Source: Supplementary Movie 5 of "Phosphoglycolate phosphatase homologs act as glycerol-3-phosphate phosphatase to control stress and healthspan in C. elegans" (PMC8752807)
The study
The authors study three worm enzymes, PGPH-1, -2 and -3, related to a mammalian phosphatase that converts glycerol-3-phosphate to glycerol. They delete or overexpress the genes and measure metabolites, fat, stress resistance, lifespan and, as an index of healthy ageing, movement, with or without excess glucose.

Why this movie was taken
It is the control in a set of four movies of day 9 animals on agar plates with 2% glucose; the other three show separate lines overexpressing pgph-2. A matching set was filmed on normal plates. This animal does not overexpress pgph-2; its exact control genotype is not given with the movie. It is a single greyscale view with no fluorescent marker. Locomotion was filmed with a worm-tracking system for 30 s per recording at 20 °C assay conditions, and software computed body bends per second, speed and peristaltic speed. Whether this file covers the full 30 s is not stated. No clock or scale bar is visible in the frames supplied.

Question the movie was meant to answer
How does a day 9 control animal move on a 2% glucose plate, and how much?

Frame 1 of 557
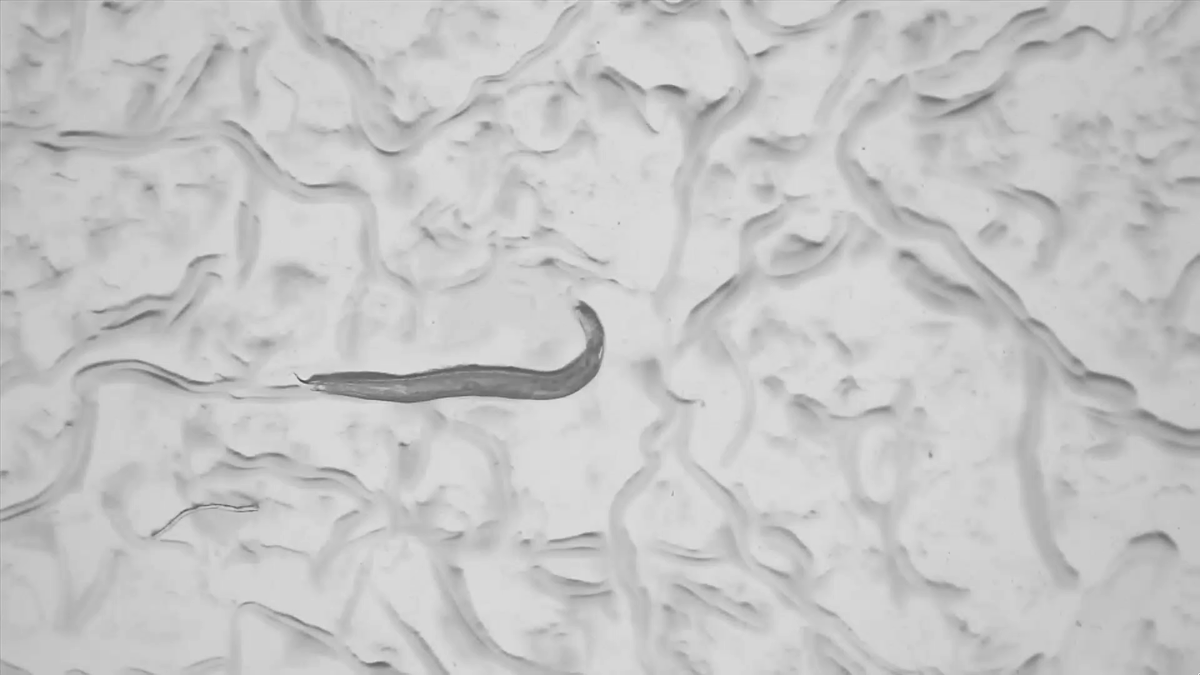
The system is one day 9 adult *C. elegans* crawling on agar with 2% glucose. Known worm biology: its body-wall muscle runs in four lengthwise strips, driven by cholinergic motor neurons that contract one side while GABAergic neurons relax the opposite side. The resulting bends travel from head to tail in forward crawling and push sideways against the groove the body presses into the surface. Command interneurons choose forward or backward drive, and a fluid-filled cavity under pressure within the cuticle gives the muscle something to bend. With age, both muscle and motor signalling decline, and excess glucose generally hastens ageing. This control supplies the baseline against which pgph-2 overexpression, which should divert glycerol-3-phosphate to glycerol, is compared.

At this moment the animal holds one deep bend in its front third, while the rest lies nearly straight, so no full wave spans the body. The whip-like tip marks the tail, and the blunt, paler opposite end is probably the head, where the pharynx lacks the granules and fat that darken the intestine in transmitted light. A track leads up to the tail, suggesting recent forward travel, and older grooves cross the lawn. A single frame cannot show whether the bend is propagating or merely held.

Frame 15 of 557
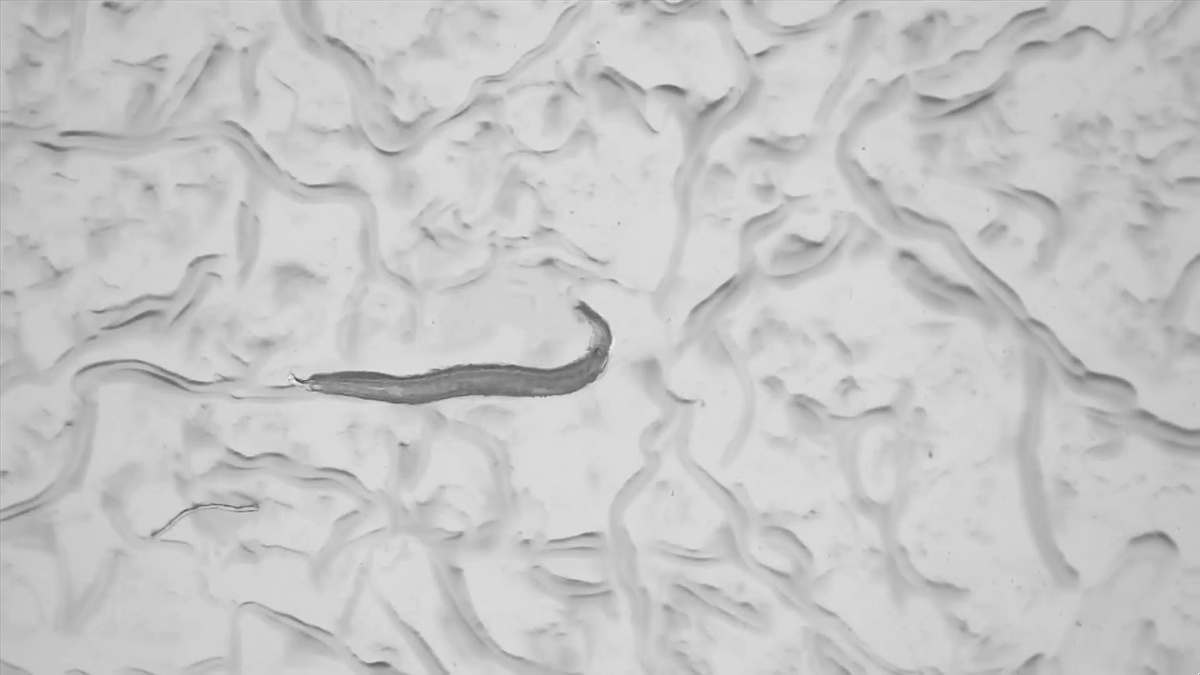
The worm is probably starting to back up very slightly while it reshapes its front bend. The gut contents and the tail shift tailward together by about 1% of body length, so the trunk is sliding as a whole rather than only changing shape at the bend. The front bend's outer side pushes a little further out at the same time, and the turn below it becomes more angular. Muscle output is therefore changing in the anterior body, probably with dorsal and ventral strips shifting their balance, rather than the posture being passively held.

The head tip appears almost fixed, but the compressed image refreshes poorly in this stretch, so head movement is probably underestimated. The midbody and posterior keep nearly the same shallow contour, so no clear wave has passed down the body. A weak reversal fits the shared tailward shift best, although it is still too small to exclude a slip. Weak drive, weak muscle or an ordinary pause could each limit travel here, and this brief interval cannot assign it to age or glucose.

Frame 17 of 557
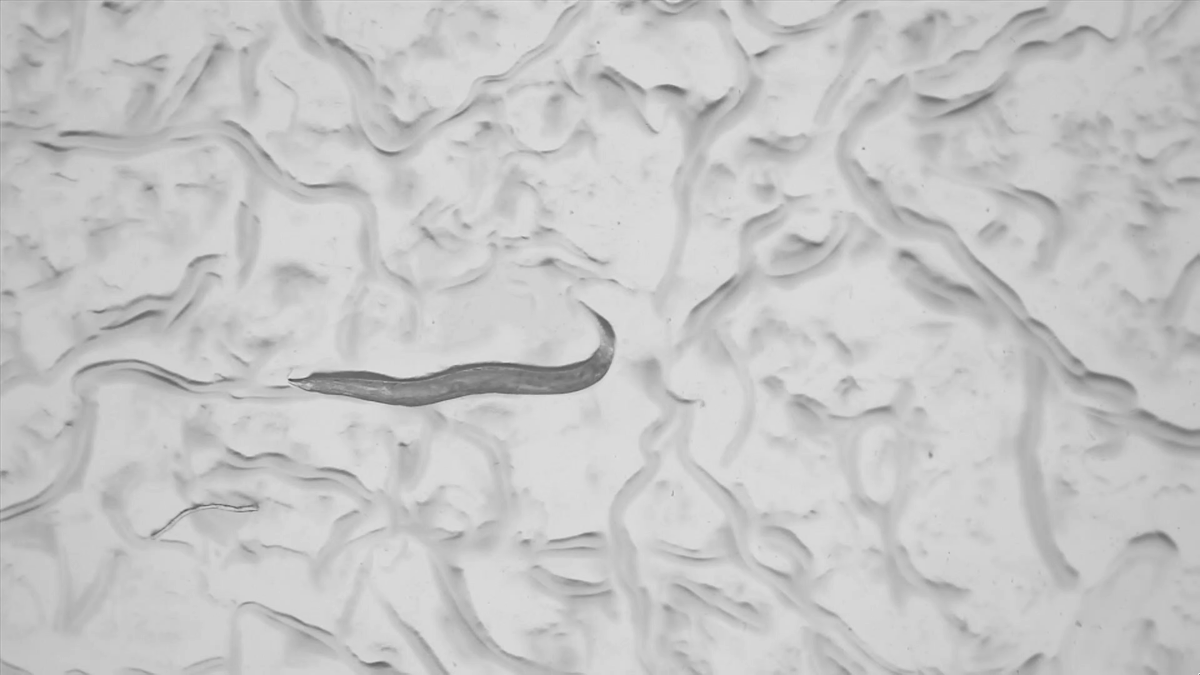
The worm has backed up by about 3% of its body length and has partly unrolled its head bend. All the gut contents from tail to neck lie tailward of where they were, by a similar amount, so the body has slid as one piece. The neck has opened by roughly 20 degrees and the midbody bend is slightly deeper. A tailward slide with the head bend opening fits weak reverse crawling, which in other worms is driven by bends travelling from tail to head (PMC5780044).

The change appears in one step because the compressed image is refreshed here, so it gathers movement from the preceding frames and cannot give a speed. It is nevertheless real displacement, since the grooves in the lawn stay where they were.

The curved end now seems to end in a long fine taper. Part of this may be a mark on the agar, so the outline alone does not make this end the tail. The opposite end still carries the thin whip-like spike of the tail, over the track it lies on.

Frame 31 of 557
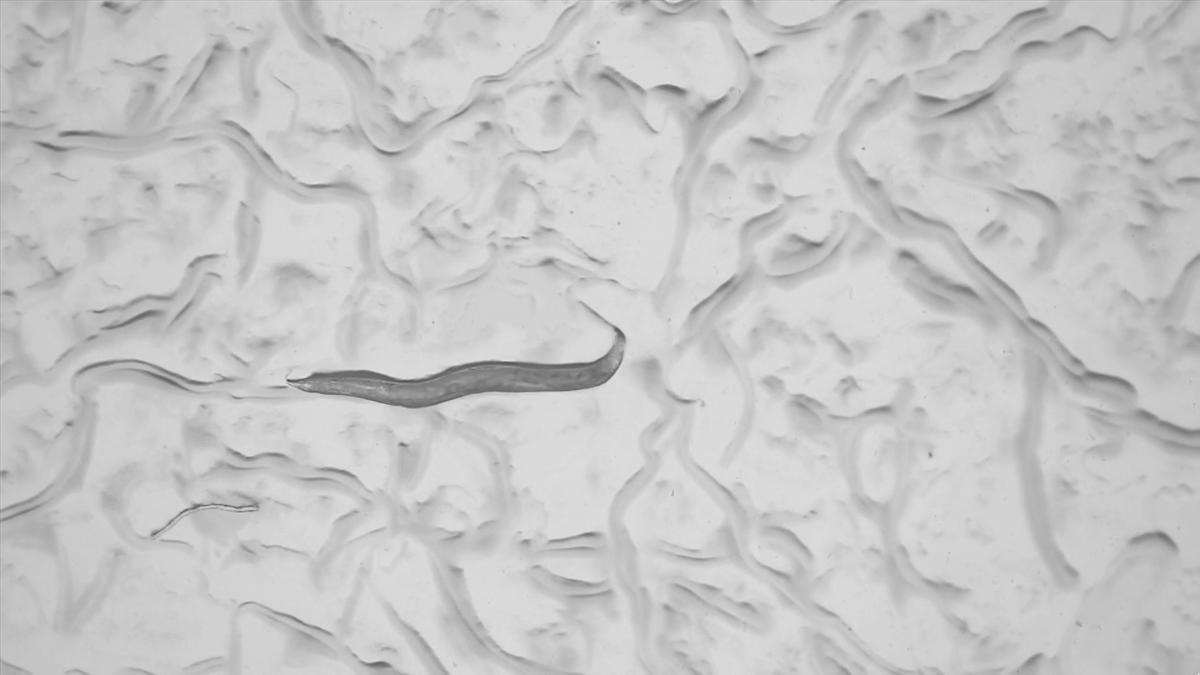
The worm is still creeping backward while its head bend moves toward the tip. The gut contents along the whole trunk shift tailward by about 1% of body length, and the midbody bend deepens a little. The neck behind the curl straightens steadily while the tip stays strongly bent, so the curvature is shifting headward. Inner-side muscle at the neck is probably relaxing before that at the tip.

The head tip sweeps outward by about 5% of body length. The fine straight line beyond it is probably not body but the mark the tip has left on the surface as it swings.

A bend moving toward the head together with a small backward shift fits a weak reversal. The opening of the head could also be a separate head swing that happens to coincide. I see no expulsion that would suggest a defecation stroke.

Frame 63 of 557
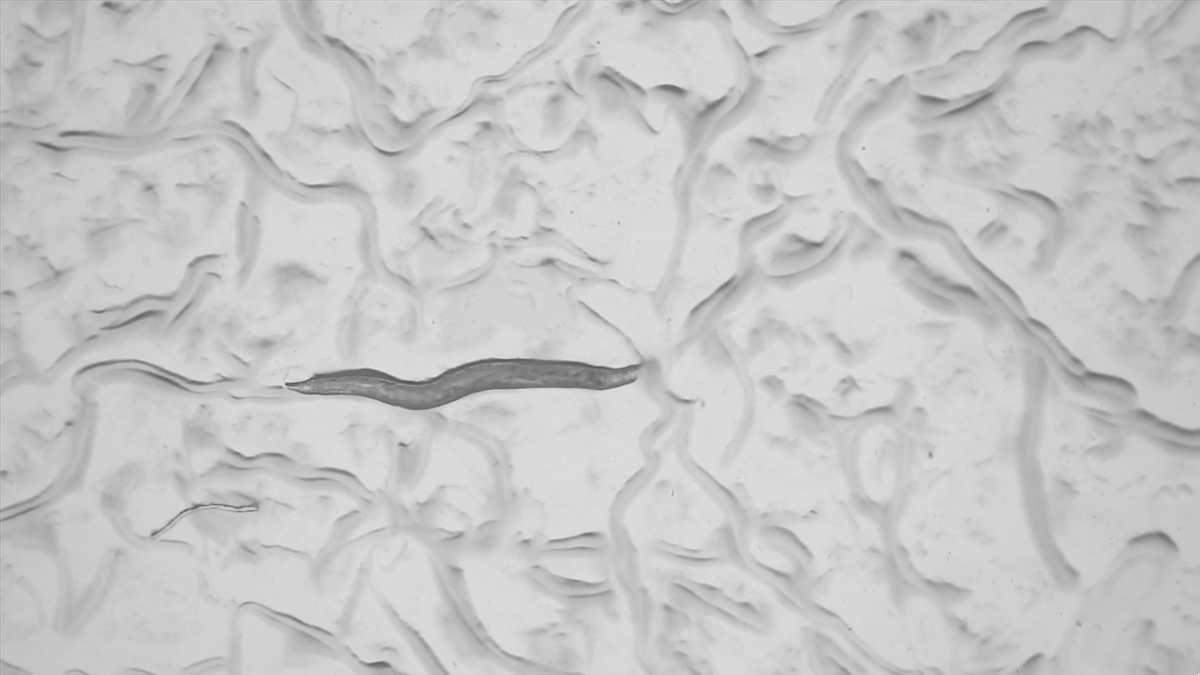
The worm is unbending its head, and its backward creep is dying away. The curled end swings smoothly until it lies almost in line with the trunk, so muscle on the inner side of the bend is probably relaxing while the opposite side shortens. The neck becomes straight first, while the tip is still clearly bent, and the remaining bend runs out toward the tip. The trunk slides tailward by only about half a percent of body length, and the midbody bend deepens slightly.

The thin line stays in place and lengthens behind the moving tip, so it is a trace left on the surface.

The neck-then-tip order fits the last part of a weak tail-to-head wave leaving through the head. In other worms, dedicated head motor neurons can also swing the head while the trunk stays still (SMDD neurons are needed for head bending, PMC6010301), so an independent head sweep remains possible.

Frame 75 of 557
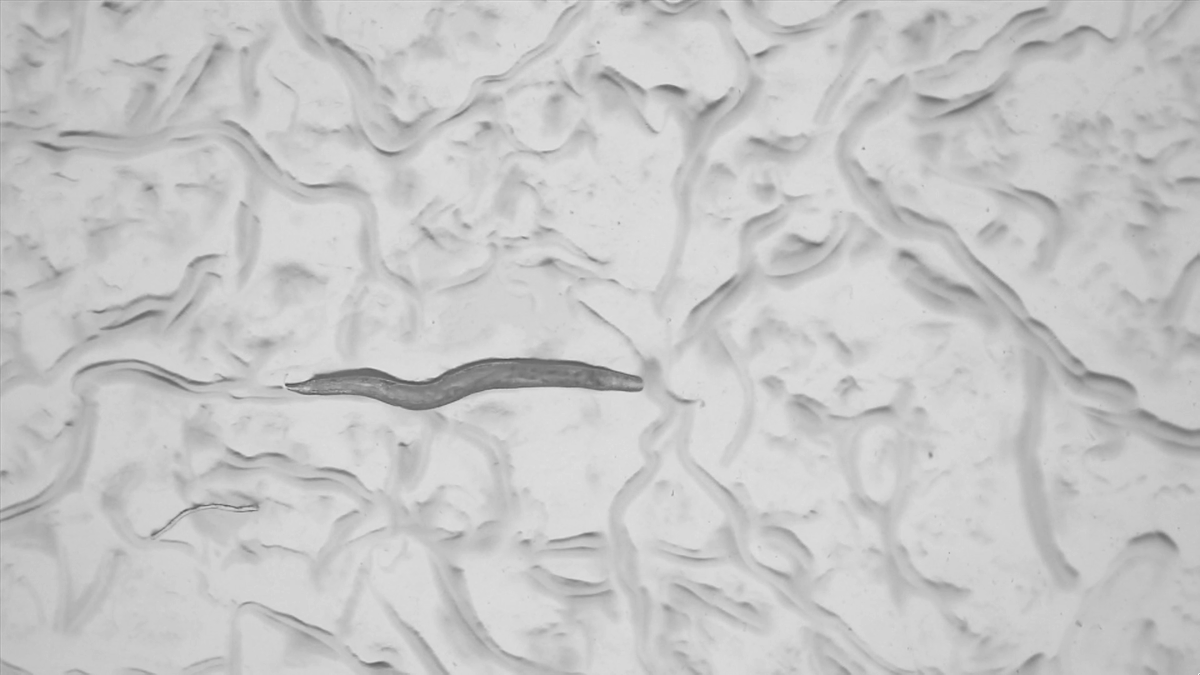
The worm is continuing its head sweep while the trunk stays parked. The probable head end swings steadily from a slight tilt towards its old side, through straight, and into line with the downward slope of the front trunk, so its former bend is now gone and very slightly reversed. The motion is gradual, without a jerk or pause. Crossing the straight position fits active shortening of the opposite muscle strip better than relaxation of the first strip alone, although elastic recoil of the cuticle could contribute.

The midbody bend keeps its depth and place, and the tapered far end does not advance. The slight gain in reach at the swinging tip is explained by unbending. Head muscle and its motor neurons therefore still work in this day 9 animal, while forward drive along the trunk is absent or too weak to start a wave. The tip is now clearly blunt, which strengthens its reading as the head.

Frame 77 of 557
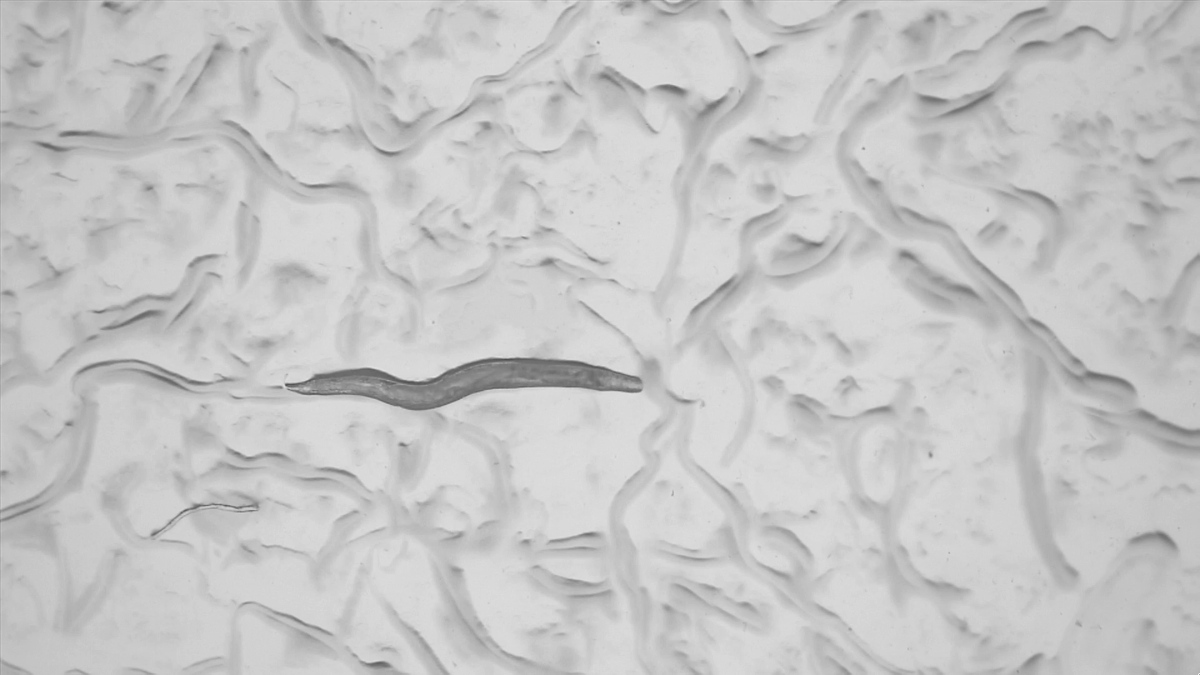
The worm does not visibly change posture over these two frames. Its blunt probable head stays in line with the downward slope of the front trunk, the midbody bend keeps its depth and place, and the tapered tail does not advance. Any further dip of the head tip is too small to separate from frame-to-frame variation.

The head sweep has therefore neither reversed nor sped up, and no wave has started down the trunk. The interval is too short to tell whether the head muscles are now holding this position or still shortening slowly on one side. It also cannot show whether the trunk is in an ordinary pause or limited by age or glucose.

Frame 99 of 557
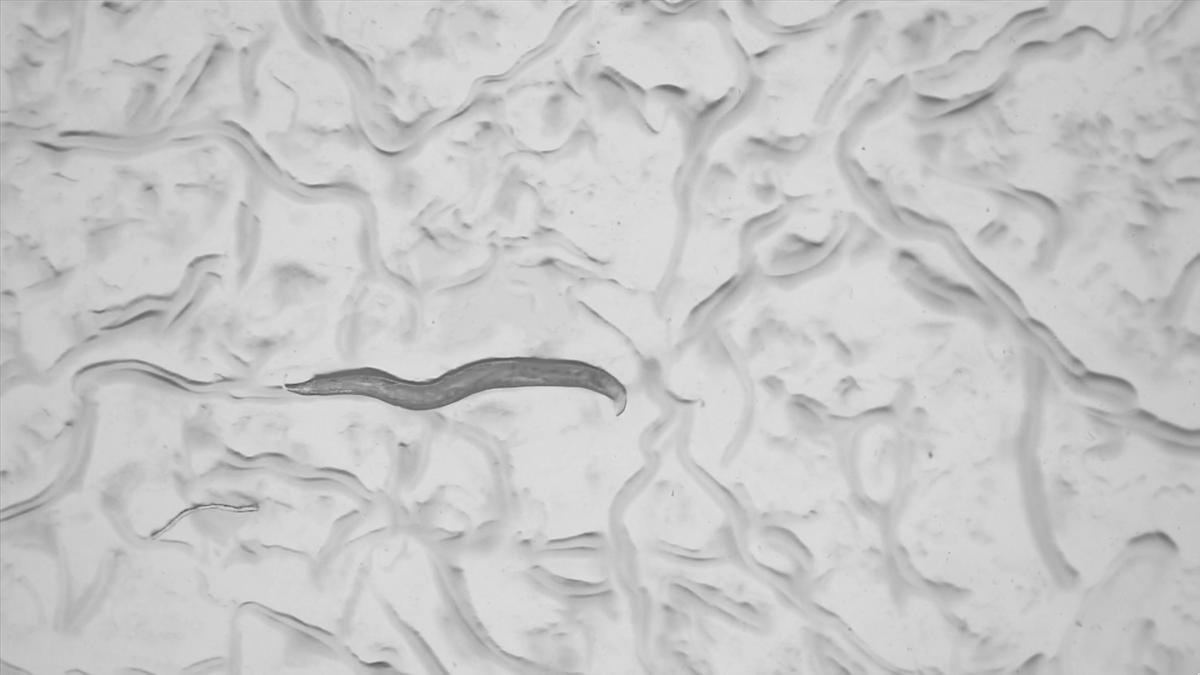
The worm is carrying its head sweep past straight into a curl towards the opposite side, so the muscle there was still shortening, not just holding. The tip dips slowly at first, then turns steadily into a hook, and the stretch behind it rounds only slightly. The end draws back from its surface trace, but curling accounts for that: the midbody bend stays put and the trunk does not slide. Contraction thus remains local, with probable relaxation of the opposing strip, and no wave or reversal crosses the trunk.

The hook exposes a narrow, pale, tapered tip in front of the dark gut contents. A tapered end is compatible with a head, because the pharynx region is clear and narrows toward the mouth, while the opposite end is dark almost to a thin whip-like spike, as expected of a hermaphrodite tail. A head probing sideways therefore fits both motion and anatomy. This old animal can bend strongly at one end without crawling.

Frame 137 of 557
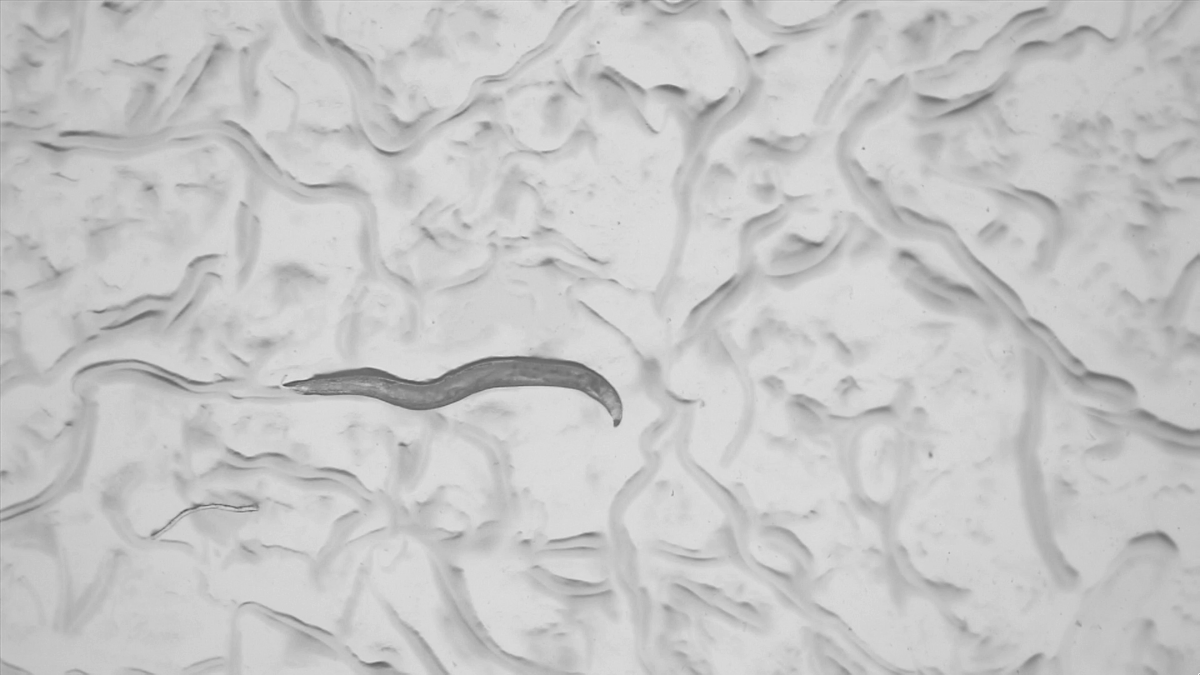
The worm briefly unhooks its head tip and then curls it again to the same side, so the muscle there is being switched in turn, not locked in contraction. The hook deepens a little further at first, opens quickly until the tip points outward along the slope of the body, pauses, then flexes back. Meanwhile the broader curve behind the tip becomes rounder and deeper. Probably the inner strip at the tip relaxes and shortens again while the neck just behind stays contracted on that side.

The midbody bend and far end keep their places, so this deepening has not become a wave down the trunk and the animal gains no ground. Small tip flexions riding on a slower bend resemble the foraging and head swings of other worms, where head muscle is controlled more finely than body muscle. They are also what a head, rather than a tail, would be expected to do.

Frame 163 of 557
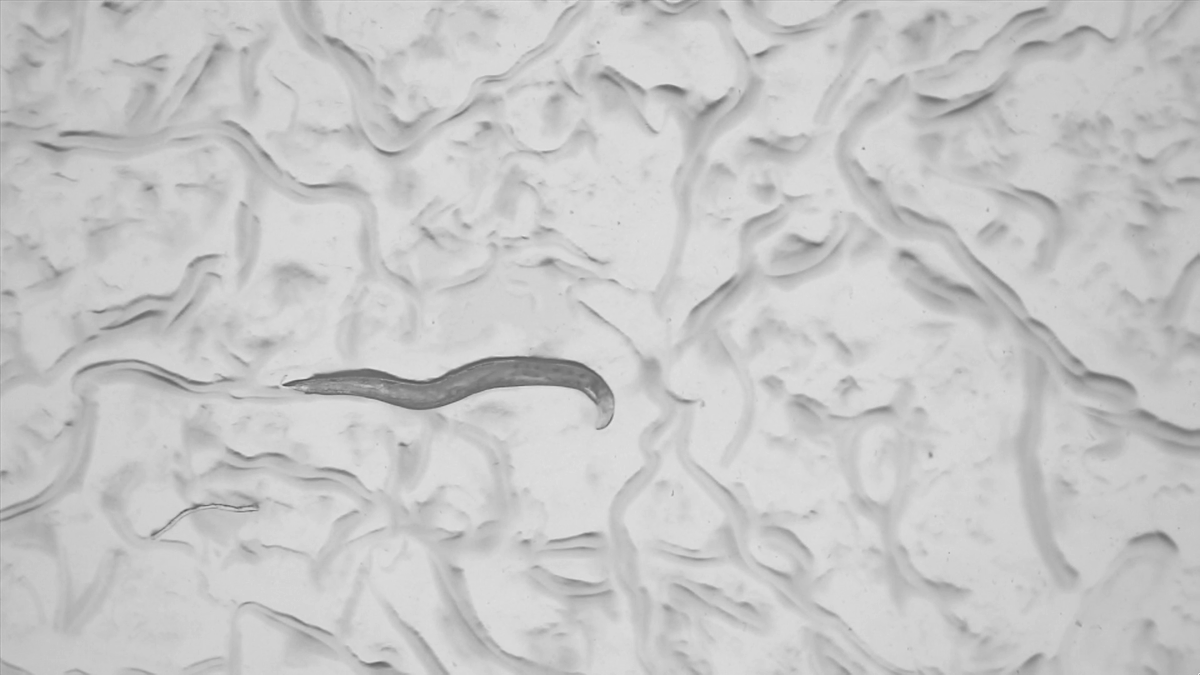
The worm is tightening the hook of its head, so muscle on the inner side is still shortening there. The tip turns inward quickly at first, then more slowly, until it points partly back beneath the body. The curve just behind it sharpens while the trunk's bends and the far tip stay in place. The contraction is therefore concentrated in the last short stretch of the body, and again starts no travelling wave.

As the hook closes, the end shows a broader, rounded outline and a clear zone in front of the dark body contents. That fits the lips and pharynx. A slight roll or change of viewing angle could also broaden the outline, and no pharyngeal bulb or pumping is resolved.

The animal is probably making a sustained sideways search while trunk locomotion is paused or weakly driven.

